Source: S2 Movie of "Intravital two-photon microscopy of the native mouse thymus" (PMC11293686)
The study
The authors develop a way to image the thymus in place in living, anaesthetised, ventilated mice. The chest is opened between two ribs and a small ring is glued to the thymus to reduce motion from the heart and lungs. They use it to study thymic blood vessels with and without sublethal irradiation.

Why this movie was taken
It is a representative video from an untreated (non-irradiated) 10-week-old UBC-GFP mouse. Green is GFP, expressed in all cells of this strain. Red is Evans blue, a dye injected into the blood to label vessels; it can also label the thymus capsule non-specifically. Blood cells can appear as dark, unlabelled shapes against the dye. Blue is autofluorescence. Single merged view, video-rate two-photon microscopy; the study recorded at 30, 60 or 120 frames per second, but the rate for this movie and its playback speed are not stated. Scale bar about 50 µm.

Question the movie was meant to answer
What can be seen inside the vessels of the native thymus over time, and how steady is the tissue during imaging?

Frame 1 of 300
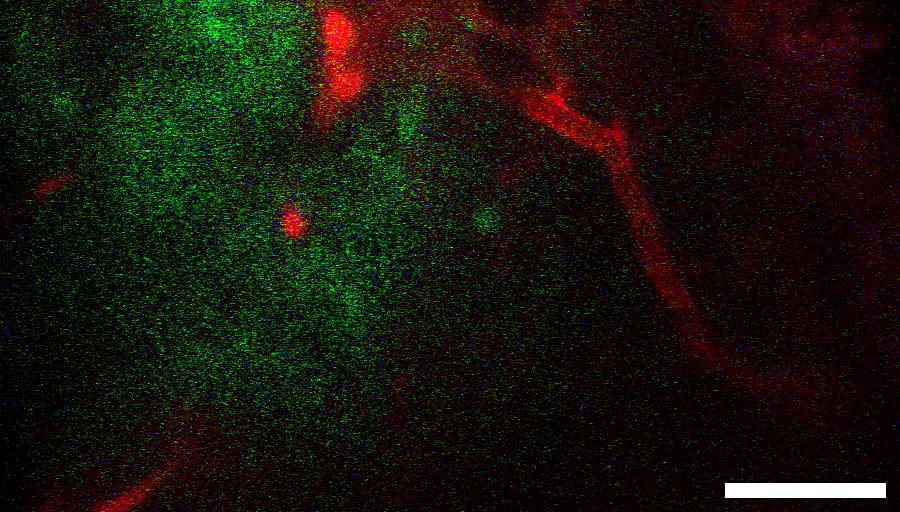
The thymus is a crowded lymphoid organ in which developing T cells (thymocytes) pack around a stromal meshwork and are fed by fine vessels. From other work, cortical capillaries form a fairly tight barrier, while progenitors enter and mature T cells leave mainly through larger vessels near the corticomedullary junction. Here the heart and breathing keep running, so the movie can test whether blood keeps flowing through this bed and how far those motions still shift the tissue.

At the start, the vessels are filled with Evans blue, which travels largely bound to plasma albumin. One continuous branch, roughly 7–8 µm wide and so of capillary calibre, bends away from a junction and fades as it probably leaves the focal plane. Its dye stays mostly confined to a sharp-edged tube, arguing against gross leakage here. The very bright rounded bodies may be vessels cut across, or cells that have taken up dye; the diffuse haze near the junction could be out-of-focus vessel or capsule.

GFP forms a dense haze on one side, probably packed thymocytes too crowded to resolve. A lone GFP-positive cell, about 8–9 µm across, lies between this parenchyma and the capillary; whether it is within a vessel is unclear. One frame cannot show flow or steadiness.

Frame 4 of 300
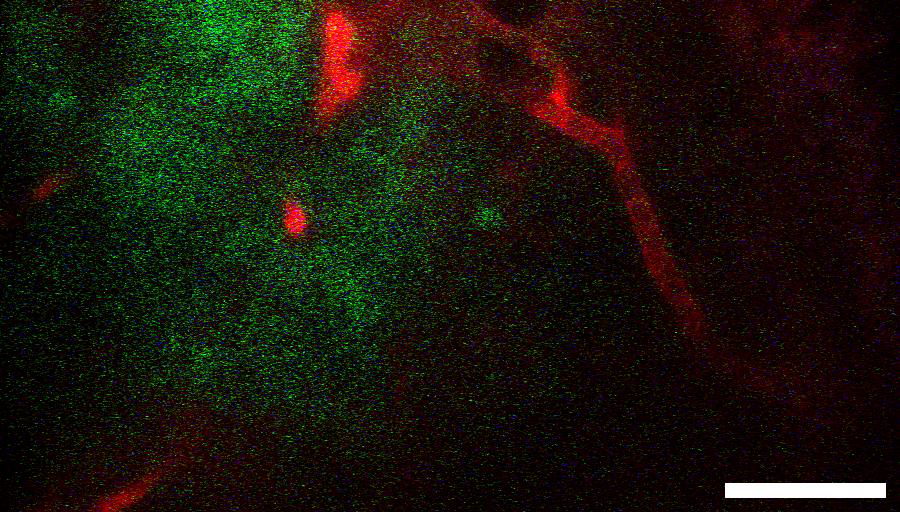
Blood is already flowing through this part of the thymus. Within three frames the dye-rich and dye-poor stretches in the capillary slide about 4–5 µm per frame toward the junction, as plasma gaps and unlabelled, probably red, blood cells would when moving in single file through a vessel this narrow. Dye brightness along the far end therefore changes as plasma gaps pass, and need not mean that this end has left the focal plane.

The organ also shifts slightly, probably pushed by the heartbeat or the ventilated lungs. The narrow limb meeting the capillary at the junction becomes clearer over the same frames, with only a micrometre or so of sideways displacement, which fits a small axial movement better than vessel dilation. The ring seems to hold the thymus well in plane, at least over this fraction of a second.

The two bright dye-filled bodies now join into one column, which favours a vessel slanting through the plane over separate dye-laden cells. The lone GFP-positive cell shifts only 1–2 µm while blood in the nearby capillary covers well over 10 µm, so it is more likely outside the vessels or adherent.

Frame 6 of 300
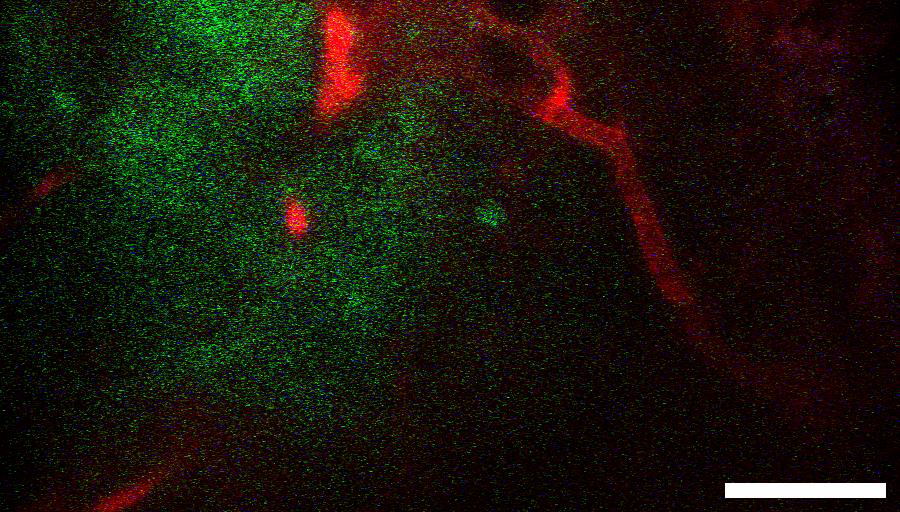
Blood keeps moving along the capillary toward the junction while the thymus drifts slightly through the focal plane. The dye-rich plasma gap followed at first along the far capillary has moved several micrometres closer to the bend, so the changing dye pattern inside this vessel is flow, whereas its walls stay where they were.

The narrow limb above the junction now looks fuller and more continuous, arching around a dye-poor patch of tissue. That change came on gradually alongside little sideways movement, and no pattern travels along the limb, so a small axial shift remains likelier than dilation or new filling.

The lobes of the bright column have merged further, and the notch between them has mostly filled with dye. This supports one vessel cut at a slant, although an unlabelled blood cell moving out of the notch could look the same. The separate dye-filled body below stays isolated, so its link to the column is unproven.

The lone GFP-positive cell holds its place and looks slightly sharper, again fitting a cell that is not being carried by blood.

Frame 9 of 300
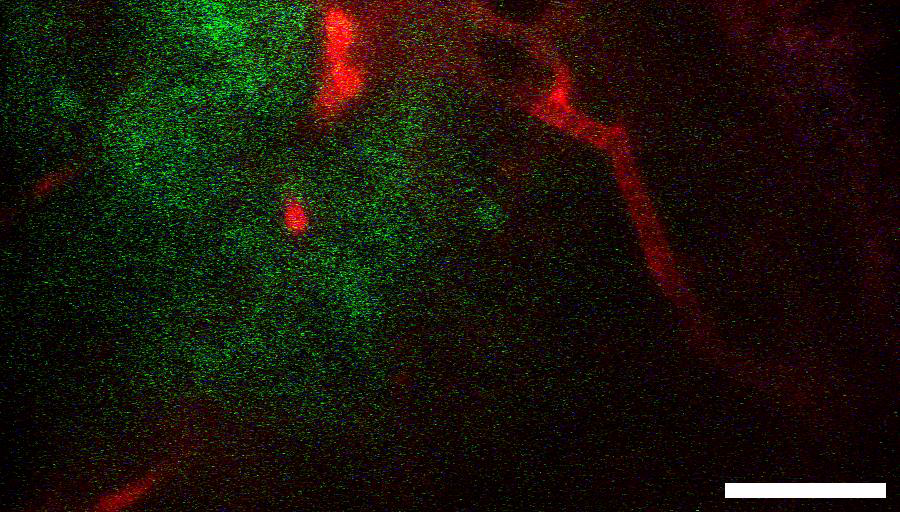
The thymus is near the far end of its excursion, as expected if heartbeat or ventilation rocks it. The isolated dye-filled body now lies about 2 µm from where it started, its greatest displacement so far, while the narrow limb above the junction is still nearly as full as before. The short vessel at the edge of the GFP-rich parenchyma has dimmed and the lone GFP-positive cell has lost some contrast, so the parts of the tissue do not pass through the focal plane in perfect unison. The capillary keeps its course and calibre, so it is not constricting or emptying.

Inside the capillary, plasma gaps and blood cells continue toward the junction at about 4 µm per frame. That is much faster than the tissue itself shifts, and it is in one direction, so it is blood flow rather than rocking.

The waist between the lobes of the bright column is visible again, so the earlier filling of that notch was not a lasting merger. A slanted vessel resampled at a slightly different depth fits best. Dye remains largely within the vessels.

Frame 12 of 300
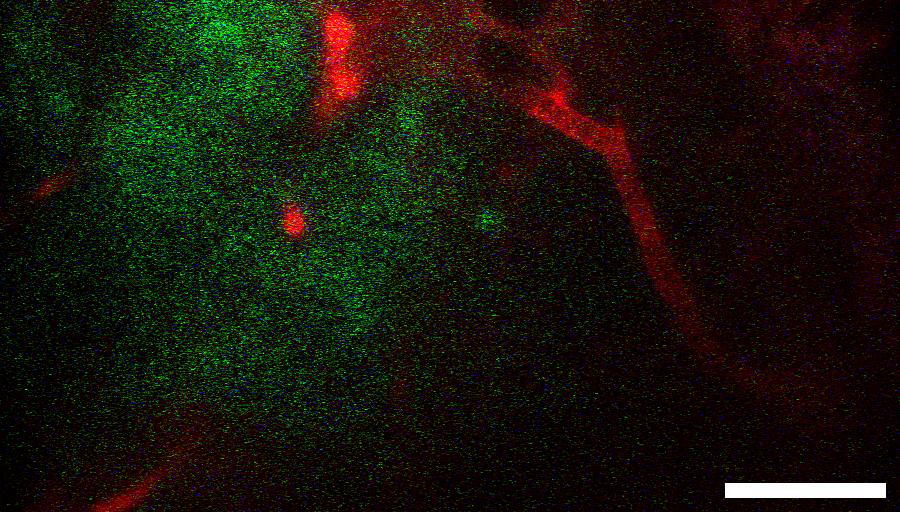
The thymus is being carried back toward the depth and place at which the movie began. The narrow limb above the junction is still well filled at first and then thins over the last two frames, and the dye-filled body returns to within about half a micrometre of its starting place. With no visible change in calibre, this strengthens the case for back-and-forth motion from heartbeat or ventilation over a change in perfusion.

The lone GFP-positive cell and the isolated dye-filled body both shift about 1.5–2 µm in the same direction, so the cell is being carried with its surroundings rather than migrating; thymocytes elsewhere crawl at roughly 6–16 µm per minute (PMC4528182).

Blood in the capillary does not share this reversal. Its pattern of plasma gaps and dark cells keeps sliding toward the junction at nearly 4 µm per frame while the tissue swings the other way, which separates flow from motion clearly. The bright column keeps its waist, and no blood cell passes recognisably through it yet.

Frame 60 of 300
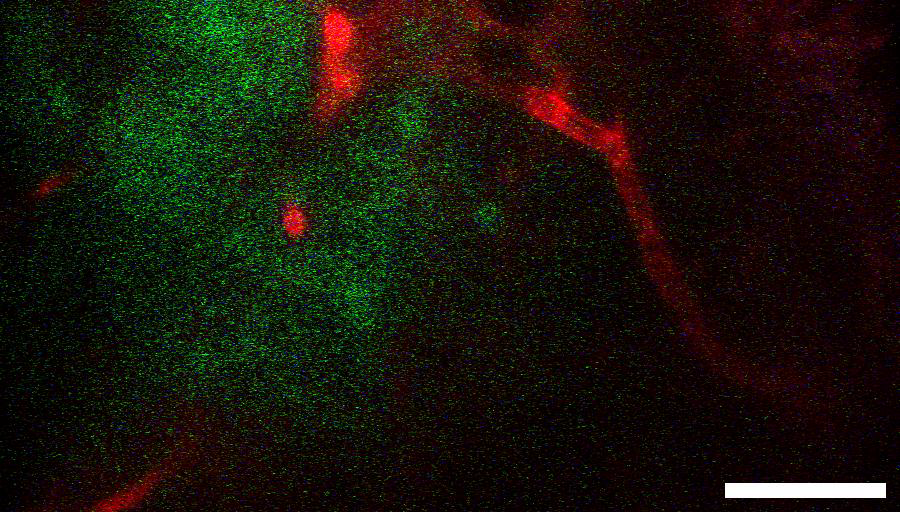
Blood flows steadily through the thymus while the tissue rocks on a repeatable path. Plasma gaps and dark cells run along the capillary toward the junction at about 4 µm per frame (120, 240 or 480 µm/s at 30, 60 or 120 frames per second). The patchy dye near the junction is this traffic: a long plasma gap reaches it around frame 33 and appears to continue toward the bright column.

A single-frame jolt at frame 19 shows where that blood goes. The focal plane lands at another depth, and a vessel about 5 µm wide arches from the capillary's junction to the lower lobe of the bright column, while the narrow limb disappears and another GFP-positive cell appears beside the arch. The usual view returns in the next frame. A sudden twitch or breath could do this; a brief instrument fault cannot be excluded. The capillary and bright column are therefore one route, normally hidden because the arch lies off the plane.

Otherwise the tissue cycles about every 11–12 frames, swinging 2–3 µm and settling back without lasting displacement. The narrow limb fills out and thins with each cycle, which is resampled depth rather than vessels opening and closing. The lone GFP-positive cell is carried with the tissue, and dye shows no new spread.

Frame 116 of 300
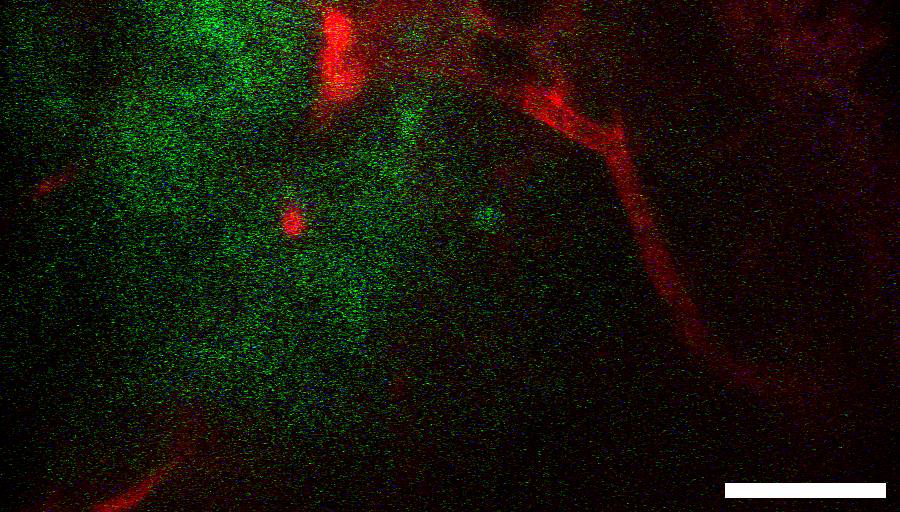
The capillary keeps delivering blood to the junction at a steady 4 µm or slightly more per frame. One wide plasma gap can be followed all along it, from the distal part around frame 70 past the bend and into the junction near frame 91, with dark blood cells ahead of and behind it. Dye then brightens in the lower lobe of the bright column some 15–20 frames later, as expected if the gap has travelled through the arch between them. Dye near the junction looks even or patchy depending on which stretch of blood is passing.

The thymus has held its structure through about five more cycles of motion, so heartbeat or ventilation is still displacing it elastically, without net drift. The capillary keeps its course and calibre, and the lone GFP-positive cell and isolated dye-filled body return to within about a micrometre. Within the latest cycle, the narrow limb fills out and thins again, while a second rounded GFP-positive cell at the outer side of the parenchyma becomes distinct mid-cycle and then fades. A cell and a vessel passing through view on the same rhythm again point to resampled depth.

The dye shows no new spread into the tissue over these 0.5–1.9 s, too short to exclude slow leakage.

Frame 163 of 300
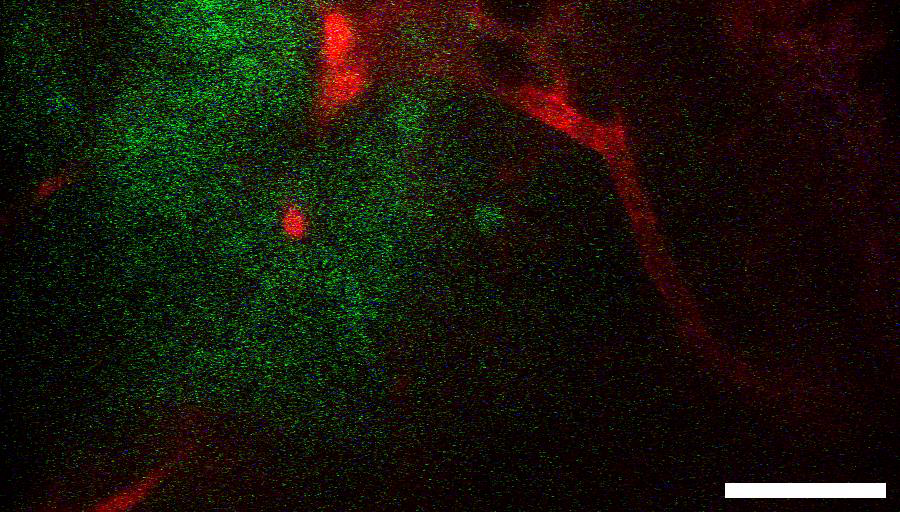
Blood moves on through the linked vessels at about 4 µm per frame, little changed from before. A bright plasma gap enters the junction near frame 140 and can be followed faintly along the off-plane arch to the bright column by about frame 155. This tracks blood directly from capillary to column, and it always travels that way. The column is at least as wide as the capillary, so it may be the collecting side of this route, perhaps a small venule, though its type is a guess.

The tissue shows no lasting change over about four more motion cycles (0.4–1.6 s). Its vessels and cells return to within about a micrometre, so it is still recoiling elastically. The narrow limb and the waist of the column differ from before, but both pass through these states within one cycle, so neither shows a change in calibre.

The isolated dye-filled body, roughly 6–7 by 10 µm, stays compact and bright throughout a cycle while the narrow limb fills and thins. That fits a capillary running steeply through the plane, although a dye-laden cell tall enough to span the motion remains possible. The lone GFP-positive cell again stays with its surroundings, and dye shows no new spread into the parenchyma.

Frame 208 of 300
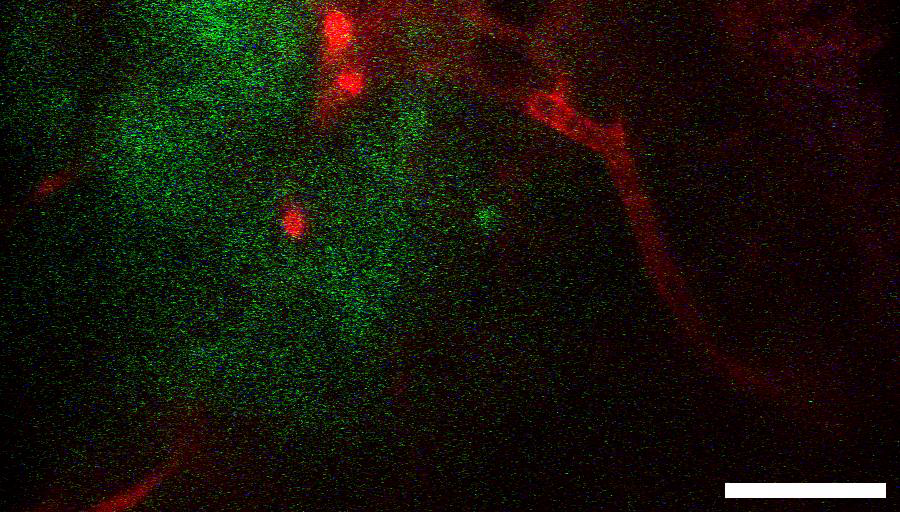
A GFP-positive blood cell seems to be entering the bright column. From about frame 195 the waist between the lobes loses dye beyond its usual rhythmic dimming, and by frame 208 the lobes are well separated. A GFP signal rises inside the column from about frame 200, just ahead of the dye-poor zone. A white blood cell displacing plasma is the likeliest source, with unlabelled red cells perhaps packed behind it; a change of depth alone would not keep the waist dark across a whole cycle.

Blood in the capillary still runs toward the junction, now averaging about 3.7 µm per frame and slightly slower than before. A dark core 5–6 µm across, rimmed by Evans blue, lies in the segment before the junction at frame 208. It was a little nearer the bend in the frame before, and another dark shape follows it, so these are unlabelled blood cells in transit. The similar core one motion cycle earlier was a different cell, since blood crosses this segment within that time.

The tissue recoils to the same place after about four more cycles (0.4–1.5 s). The capillary, the isolated dye-filled body and the lone GFP-positive cell hold their places to within about a micrometre, with no new dye spread.

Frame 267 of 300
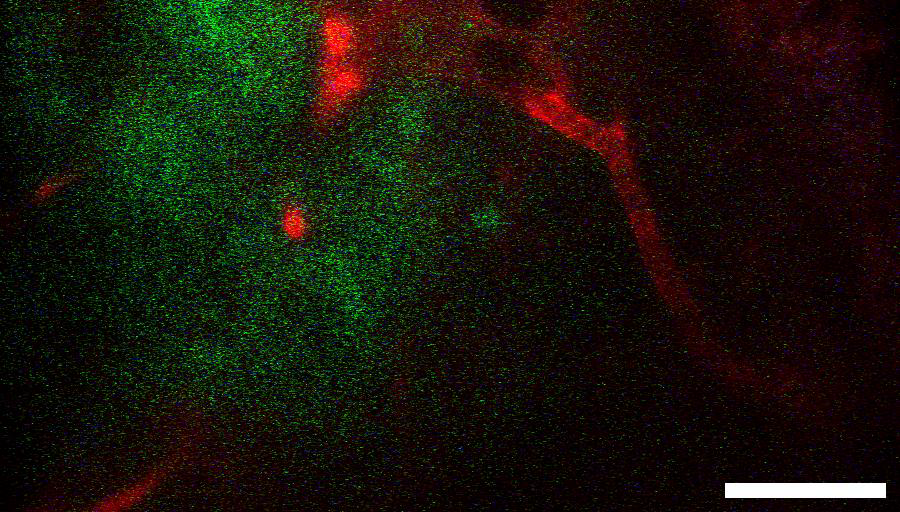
The GFP-positive cell crosses the bright column and leaves view, showing blood moving through this vessel. A dye-poor zone travels from the waist through the upper lobe at about 0.4 µm per frame (12–50 µm/s), and GFP moves just ahead of it, strongest around frame 230 and nearly gone by frame 255. Crawling thymocytes manage only 6–16 µm per minute (PMC4528182), so this cell is carried, or rolls, in blood. It is probably a leukocyte, with dark red cells perhaps queued behind it. Dyed plasma refills the column, and narrower dark streaks then follow the same way at nearly 0.9 µm per frame, without matching GFP, as red cells might once the slow cell has passed.

The capillary still feeds the junction, but its blood has slowed to about 2.8 µm per frame. Dye fills the segment before the junction more evenly at the end because earlier dark cells have moved through it and been replaced. A bright plasma gap passes there around frames 240–249 and continues into the arch.

Another single-frame jolt, at frame 225, briefly shifts the depth and brings a GFP-positive cell beside the arch back into view. Otherwise the tissue cycles elastically, settling to within about a micrometre. Dye shows no new spread into the parenchyma over these 0.5–2 s.

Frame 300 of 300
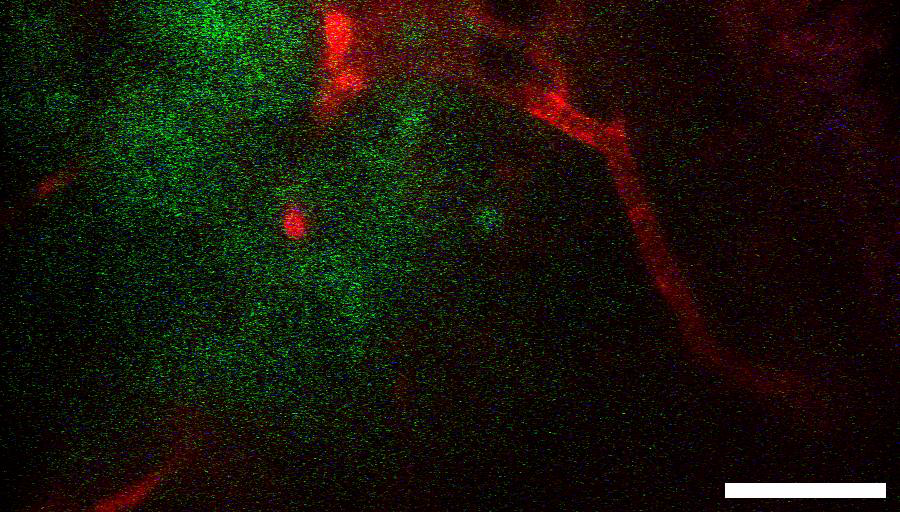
Blood in the capillary ends the movie running at about half its opening speed. Its plasma gaps and dark cells still move toward the junction, but now at about 2 µm per frame. The vessel keeps its calibre of 7–8 µm, so local constriction is not the visible cause; a rise in downstream resistance, a fall in feeding pressure or diversion into another branch could each slow it. Slow passage of the GFP-positive cell through the column may have contributed, but the capillary has not sped up since that cell left, which weakens a simple temporary plug.

The bright column is filled with dyed plasma again along its upper lobe, and no further GFP-positive cell crosses it. Its lower lobe varies as blood arrives and as the tissue shifts in depth.

The thymus still recoils elastically after about three more cycles (0.3–1.1 s). The narrow limb above the junction fills out and thins again, and the isolated dye-filled body and lone GFP-positive cell finish within about a micrometre of where they were. Over the whole 2.5–10 s, that lone cell was clearly not swept away in blood, though a thymocyte crawling at micrometres per minute could look just as still. Dye shows no new spread into the parenchyma, but slow leakage would need longer imaging.

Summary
The thymus stays perfused throughout. Plasma gaps and unlabelled, probably red, blood cells run in single file along a 7–8 µm capillary to its junction, and on through an arch into the bright column. At first they move about 4 µm per frame (120–480 µm/s at 30–120 frames per second), then slow from about frame 180 to half that speed by the end. Between about frames 195 and 255 a GFP-positive cell, probably a leukocyte, crosses the column with a dye-poor zone behind it, at about 0.4 µm per frame. Dye then refills the column, and quicker dark streaks follow the same way.

Meanwhile the tissue rocks through the focal plane about every 11.5 frames, swinging 2–3 µm and recoiling. The vessels keep their layout and calibre, and Evans blue shows no new spread into the parenchyma.

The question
The movie answers this well for a few seconds. Inside the vessels it shows dyed plasma, passing blood cells and one GFP-positive cell in transit. Flow direction is clear: capillary to junction to column, never the reverse. A plasma gap takes roughly 20 frames from junction to column. Flow is not resolved in the narrow limb or the other short vessels.

Steadiness is good, with the tissue's average position over successive cycles drifting less than a micrometre. The exceptions are single-frame jolts at frames 19 and 225. Frame 19 lands at another depth and reveals the arch joining junction to column. A second, weaker rhythm of about 7.3 frames is also present. If the two rhythms are ventilation and heartbeat, they would be about 157 and 248 per minute at 30 frames per second, or 313 and 496 at 60; 120 would make both implausibly fast. Absolute speeds remain uncertain, as does stability over minutes.

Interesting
1. The GFP-positive cell moves more slowly than blood in the capillary, a dye-poor zone trails it, and faster streaks follow once it has gone. A leukocyte may have held back a train of red cells. I am confident of the directed passage, but not of cell type or whether it touched the wall. Labelled leukocytes and red cells, filmed at a known rate, would test this.

2. Capillary blood slows to about half its opening speed without visible narrowing. The fall begins near the time the GFP-positive cell enters the column downstream, but outlasts its exit. Raised downstream resistance, lower feeding pressure or diversion into another branch could explain it; longer recordings of several connected vessels alongside blood pressure would tell.

3. A lone GFP-positive cell stays between the parenchyma and the capillary throughout while blood streams past. It may be a resident stromal or myeloid cell, or a thymocyte crawling too slowly to detect. Its identity is a guess. Imaging for 30 minutes with lineage reporters and depth stacks would tell.

